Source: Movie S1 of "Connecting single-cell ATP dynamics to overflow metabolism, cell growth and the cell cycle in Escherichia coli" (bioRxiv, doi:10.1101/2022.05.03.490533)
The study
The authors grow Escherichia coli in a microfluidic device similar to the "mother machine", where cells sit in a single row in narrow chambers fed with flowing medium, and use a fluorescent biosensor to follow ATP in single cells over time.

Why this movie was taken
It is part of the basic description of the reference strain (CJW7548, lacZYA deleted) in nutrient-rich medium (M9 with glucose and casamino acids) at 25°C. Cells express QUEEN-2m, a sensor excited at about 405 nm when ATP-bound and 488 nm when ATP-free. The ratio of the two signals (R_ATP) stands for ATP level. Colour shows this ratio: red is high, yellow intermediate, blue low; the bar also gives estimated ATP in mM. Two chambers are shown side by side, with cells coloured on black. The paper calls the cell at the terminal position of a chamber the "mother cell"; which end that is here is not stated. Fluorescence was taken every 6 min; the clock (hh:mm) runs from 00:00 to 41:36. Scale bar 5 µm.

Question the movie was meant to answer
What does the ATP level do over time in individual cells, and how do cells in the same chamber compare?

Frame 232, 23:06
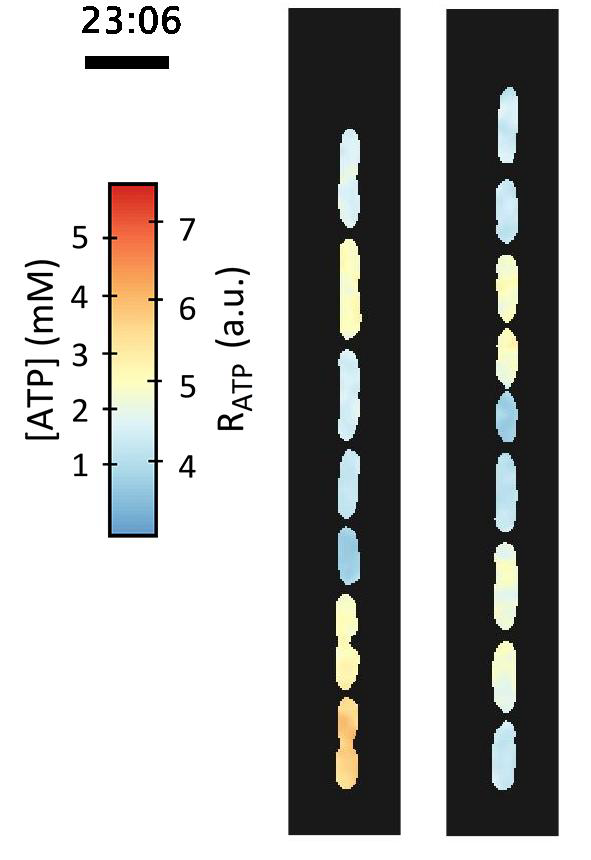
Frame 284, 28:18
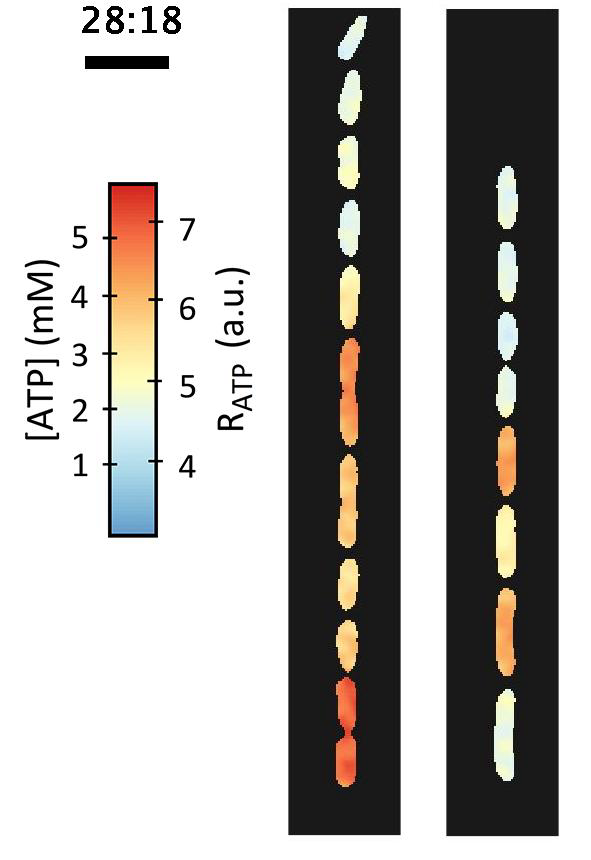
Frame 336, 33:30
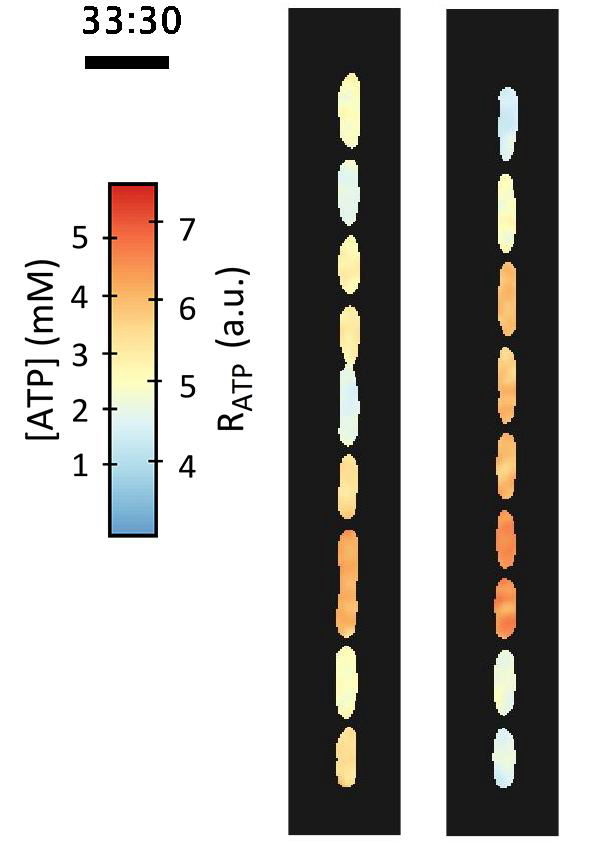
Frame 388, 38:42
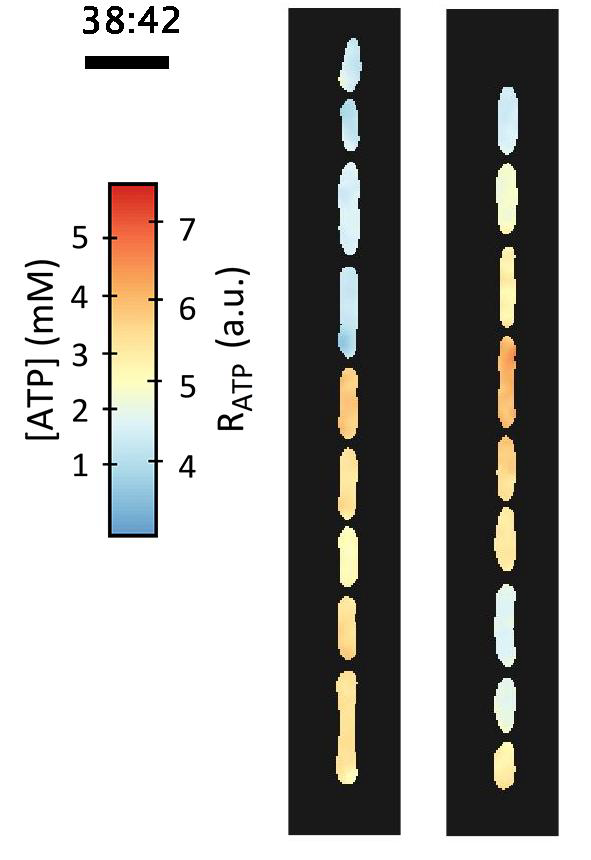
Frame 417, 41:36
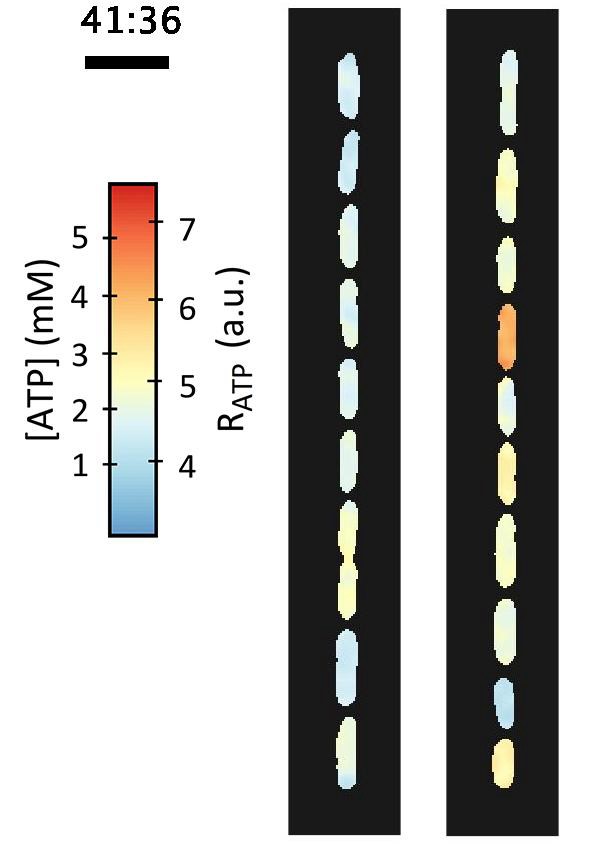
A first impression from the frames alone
ATP fluctuations are damped in slowly growing cells. Seen: after 33:42 the slow end cell stays near 3-3.7 mM apart from one dip, and its slow neighbour is steady near 3.4 mM from 35:00 to 37:48. The fast-growing end cell next door swings between about 1.5 and 5 mM in the same hours under the same feed. Inference: growth and biosynthetic or overflow flux may themselves generate the ATP fluctuations, so reducing flux would quiet them. The evidence is one family.

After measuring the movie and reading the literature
Slow growth does not steady bacterial ATP
Three of seven slow-growing relatives in one chamber had spells of unusually steady ATP, but none of the 21 other slow cells in the movie did, and the source paper's thousands of cell cycles show that slower cells usually fluctuate more.

First, what went against the claim. If slow growth calms ATP, slow cells elsewhere should also be calm. They are not: outside the family the reader noticed, 0 of 21 slow cells has a quiet 90-minute window, against 3 of 7 inside it. Experiments that could test the proposed cause, such as slowing growth with a drug or reporting overflow, cannot be done from this movie.

The reader's contrast is partly real. The neighbouring cell holds 2.9-3.9 mM for almost 3 h, in the lowest 1% or so of 272 cycles. The end cell in the other chamber spans 1-5 mM, though its growth is ordinary rather than fast. The slow end cell, which takes about 9 h to divide, was described too kindly: it starts the window at 4.7 mM, dips to 1.8, and soon afterwards drops to 1.0. Its SD over the whole cycle is in the 83rd percentile.

My first account, that the whole family became slow and quiet together, also fails. Its founding sister pair have SDs of 0.68 and 0.62; four of its seven slow members have no quiet window, and some of its quiet windows belong to faster cells. What is seen is patchy calm in related cells. The difference from other slow cells is nominally significant (p=0.011), but the family was chosen by eye and relatives are not independent.

Across this movie, slower cycles fluctuate more (rho -0.45; -0.52 and -0.38 in the two chambers; -0.18 after allowing for cycle length). With fixed windows the trend is weak, not significant in the second chamber alone, and gone after detrending. So the movie alone refutes damping better than it proves the opposite. The source paper does that: 6911 cycles in this medium, and every other strain and medium tested, show growth falling as fluctuation rises.

Part of the reader's mechanism is already in the paper at the level of conditions. Poor media, cyanide, starvation and loss of acetate overflow reduce fluctuations. The delta-pta mutant is calm at normal growth rate, pointing to overflow rather than growth speed.

The cause of the calm patches is untested. Relatives share growth rate and fluctuation size, and multi-generation slow episodes are known, so a shared state is plausible; chance is too. A low-ratio old pole from about frame 380 may be a local inclusion or optical. One family in one of two chambers is an anecdote. Counting slow, quiet families in the authors' full dataset would settle whether it is more.

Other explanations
1. Lower growth or overflow flux quiets ATP (the reader). For: across conditions, poor media, acetate mutants, KCN and starvation reduce fluctuation. Against: delta-pta is quiet at normal growth rate; within this medium the sign is reversed. Growth as cause: 5-10%. Local loss of acetate overflow in this family: possible, untested, 10-15%.

2. Chance plus selection by eye. For: quiet windows also occur in 16 of 188 non-slow windows elsewhere, and only 3 of 7 slow relatives show them. Against: 0 of 21 other slow cells. About 30%.

3. Slower rather than smaller swings. For: lag-1 autocorrelation rises as growth falls (-0.27; -0.28 to -0.29 without late chamber 1), and the end cell still spans 1-4.7 mM. Against: the neighbour has no large swing in a 3 h cycle, and smaller 6-min steps in slow cells are hardly supported outside the late family (0.08-0.11 at 15 frames, not significant; 0.23-0.26 at 20). May contribute for the end cell.

4. Changed sensor response, brightness or focus. For: from about frame 380 the old pole of the slow cell reads 0.2-0.3 R units below the cell. Against: R later falls to 3.96, so the sensor still responds; the paper finds similar behaviour at 25% sensor level and nearly constant pH. Raw channels are not in the movie, so untested. 5-10%.

5. Repeated frames or saturation. Excluded for the window: lengths grow and values are mid-bar.

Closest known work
Nearest: the source preprint 10.1101/2022.05.03.490533 (opened). Same strain and medium; it reports larger fluctuation in slower cells within a condition and smaller fluctuation when acetate overflow is reduced. Left as new: only the description of one family with quiet stretches in 3 of 7 slow cells, against that rule.

PMC6297224, Patange 2018 (passages opened): multi-generation slow-growth pulses linked to RpoS in the mother machine. Similar slow episodes; no ATP in the passages read.

PMC4185378, Yaginuma 2014 (passages opened): the QUEEN sensor, insensitive to growth-rate change, ATP diversity in snapshots; no link between fluctuation over time and growth in the passages read.

PMC5795003 (passages opened): NAD(P)H oscillation in the E. coli cell cycle; no amplitude-growth relation in the passages read.

PMC12802146 (passages opened): old-pole aggregates and growth decline; possibly relevant to the low-ratio pole.

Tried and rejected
- First segmentation merged dividing cells (chamber 1 about frames 47-100; chamber 2 frames 362-364 and 368); replaced by neck-width splitting and lineage matching.
- 'The whole family is slow and quiet together' (my first report): rejected by lineage counts, 3 of 7.
- Per-cycle SD is confounded with cycle length (rho 0.49); hence fixed windows and a partial correlation (-0.18; -0.20 without the family).
- Fixed windows, SD against growth, all cells: -0.13, -0.18, -0.12 (not significant) for 10, 15, 20 frames; detrended: -0.02, -0.05, +0.11, none significant. Chamber 2 alone -0.12 and -0.15, not significant; late chamber 1 alone about zero.
- Median 6-min step rises with growth in windows (0.19 at 15 frames, 0.37 at 20), which favours the reader; without late chamber 1 it is 0.08-0.11 and 0.23-0.26, and per cycle it is 0.02.
- Excluding cycles clipped at the bar top: rho -0.44.
- Not run, because they need other data: raw 405/488 signals, sensor level, an overflow or stress reporter, other chambers.
- The paper's main text and Figs 1 and 7 were opened before tracking, so the analysis was not blind.

